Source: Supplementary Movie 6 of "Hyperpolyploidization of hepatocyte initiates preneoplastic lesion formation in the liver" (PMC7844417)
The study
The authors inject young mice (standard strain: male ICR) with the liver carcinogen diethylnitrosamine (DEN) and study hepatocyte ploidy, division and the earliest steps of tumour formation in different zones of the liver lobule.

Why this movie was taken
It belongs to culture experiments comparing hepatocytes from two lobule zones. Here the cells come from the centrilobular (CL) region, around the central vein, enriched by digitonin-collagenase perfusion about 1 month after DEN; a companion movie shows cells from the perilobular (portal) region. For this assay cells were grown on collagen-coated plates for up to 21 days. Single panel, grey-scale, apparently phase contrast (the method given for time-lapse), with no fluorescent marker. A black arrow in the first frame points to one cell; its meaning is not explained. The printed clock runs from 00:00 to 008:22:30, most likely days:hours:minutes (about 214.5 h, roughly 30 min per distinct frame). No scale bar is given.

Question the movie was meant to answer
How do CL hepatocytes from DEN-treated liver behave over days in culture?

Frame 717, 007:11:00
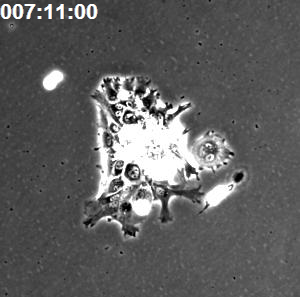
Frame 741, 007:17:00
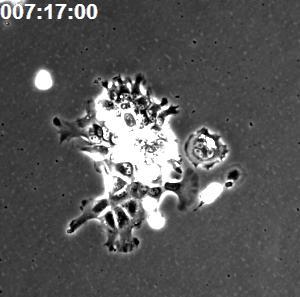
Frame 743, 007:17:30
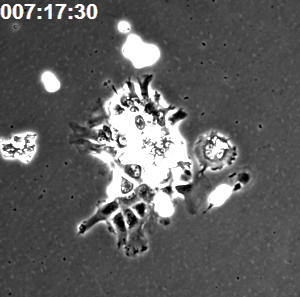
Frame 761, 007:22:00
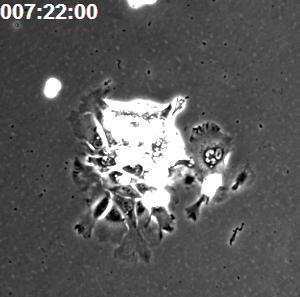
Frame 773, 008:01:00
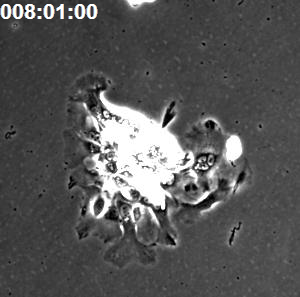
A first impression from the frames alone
Spaced ringed bodies in a released cell later pack inside a single dark-rimmed compartment. Seen: when the cell leaves (frame 711), three or four ringed bodies with dark centres lie apart in its cytoplasm. By frames 760-817 about four bright bodies are crowded inside one round, dark-rimmed zone while the cell spreads a lamella. The change in arrangement is as interesting as the count. Inference: nuclei of a multinucleate hepatocyte may be gathering into one cluster, or one large nucleus may hold several big nucleoli or inclusions. Vacuoles, lipid droplets or an engulfed cell could look the same. Nuclear clustering would bear on how hepatocyte ploidy changes, which is the study's subject, but phase contrast cannot identify the bodies.

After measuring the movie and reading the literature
Liver cell's several nuclei look packed
One cultured liver cell seems to hold three or four nuclei that later look crowded together, but their centres moved only about one pixel closer, and much of the crowding comes from the bodies looking larger and the rim around them darker.

What could not be tested comes first: no DNA, membrane or lipid label exists, the centres were placed by hand once and not blind, both automatic detectors failed, and everything rests on one cell in one movie.

The paper asks how carcinogen-exposed hepatocytes change their genome copies. A cell whose nuclei gathered would bear on that, so the claim has two parts: that the ringed bodies are nuclei, and that they move together.

The bodies are real. In a cell leaving the colony flank around frame 695, three or four bright ovals with dark centres are seen over about 25 h. They resemble what the authors label as nuclei in 3 of 5 other movies opened: bright ovals with dark nucleoli in dark cytoplasm. Droplets in Movie 1 lack the dark centre. A multinucleate hepatocyte is the best reading, as an inference.

The packed look is also real, but most of it is not movement. Mean distance between three traceable bodies falls from 9.9 to 9.0 px, and the largest from 12.4 to 10.0 px. That fall is consistent and exceeds frame scatter, so a small convergence is possible; it is also near my guessed placement error, and the first and last frames run the other way. Meanwhile the bodies look about 30% larger and the rim darkens from 81 to 44 grey levels. Roughly half of the closing gap is apparent size. The "compartment" is probably the organelle-rich zone around the nuclei, seen more clearly in a flatter cell; height was not measured. Ringed bodies in such a zone are already present at 643-683, probably in the same cell.

At 741-745 the image jumps, debris appears and the field shifts about 5 px, as a medium change would give. It is not the only cause: the largest separation and the rim radius had already changed by 731-739, and the rim darkened only by 757, about 4 h later.

At 801-803 the bodies vanish in a bright flash, and altered bodies appear later. Joint mitosis without cleavage is not excluded, but cannot be resolved, and the cell is then lost.

The source reports abscission failure giving binucleate cells, and Fig. 3h shows a tight group of DAPI-bright bodies in a non-colony field. The nearest opened paper reports two nuclei merging at mitosis in cultured hepatocytes. What is left is a single, unstained case of a probable 3-4-nucleus hepatocyte, of low interest.

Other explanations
1. A real but small convergence of nuclei (about 40%; it can coexist with the appearance change). For: 9% fall in mean and 19% in largest distance, above frame scatter. Against: about the size of the guessed placement error; first and last frames go the other way; a 2D projection; bodies probably already clustered at 643-683.
2. One large nucleus with several inclusions or nucleoli (about 8%). For: the dark-rimmed zone, about 18 px across, is near the size of a large neighbouring nucleus. Against: nucleoli are phase-dark, whereas these are bright bodies each with a dark centre, shifting relative to each other.
3. Lipid droplets or vacuoles (about 5%). For: a bright saturated body grows beside them at 725-743. Against: that body has no dark centre.
4. Engulfed or overlapping cells (about 7%). For: a bright rounded cell passes beside the cell at 761-773. Against: the bodies are there before and after.
5. Nuclear fusion: not supported; several bodies remain separately visible to 793.

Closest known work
Nearest opened: PMC5740157 (passages). Cultured Per-null mouse hepatocytes fail abscission and become binucleate; in one traced cell both nuclei merge at M phase. Same: cultured multinucleate mouse hepatocytes in time-lapse. Differs: two nuclei, mitotic merging. Left as new: only one likely 3-4-nucleus cell with a compact nuclear group, unstained.
PMC7844417 (source, opened in passages): DEN raises abscission failure and hyperpolyploidy. Differs: two nuclei, no account of their arrangement.
PMC3192148 (opened by word search, no match on multinucleate terms): ploidy and centrosomes in normal hepatocytes.
PMC5125678 and PMC11090133 (abstract openings only): hepatocyte binucleation by cytokinesis failure.
Searches on nuclear clustering returned no hepatocyte case.

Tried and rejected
Automatic detection by LoG and ring template: failed, not used. Drift at frame 777 in a check (24.5 px): spurious, a bright cell entered the reference patch. Defocus as the whole cause: background sharpness fell only modestly (Laplacian variance 56-65 before, 41-57 after apart from that patch error). My first reading, that spacing did not change, was too strong: the distances do fall slightly. My first use of frame 749 as a brightening without mitosis was wrong: saturated fraction there was 0.07, no higher than at 747 (0.10). Fusion: not supported. Mitosis at 799-809: not provable.

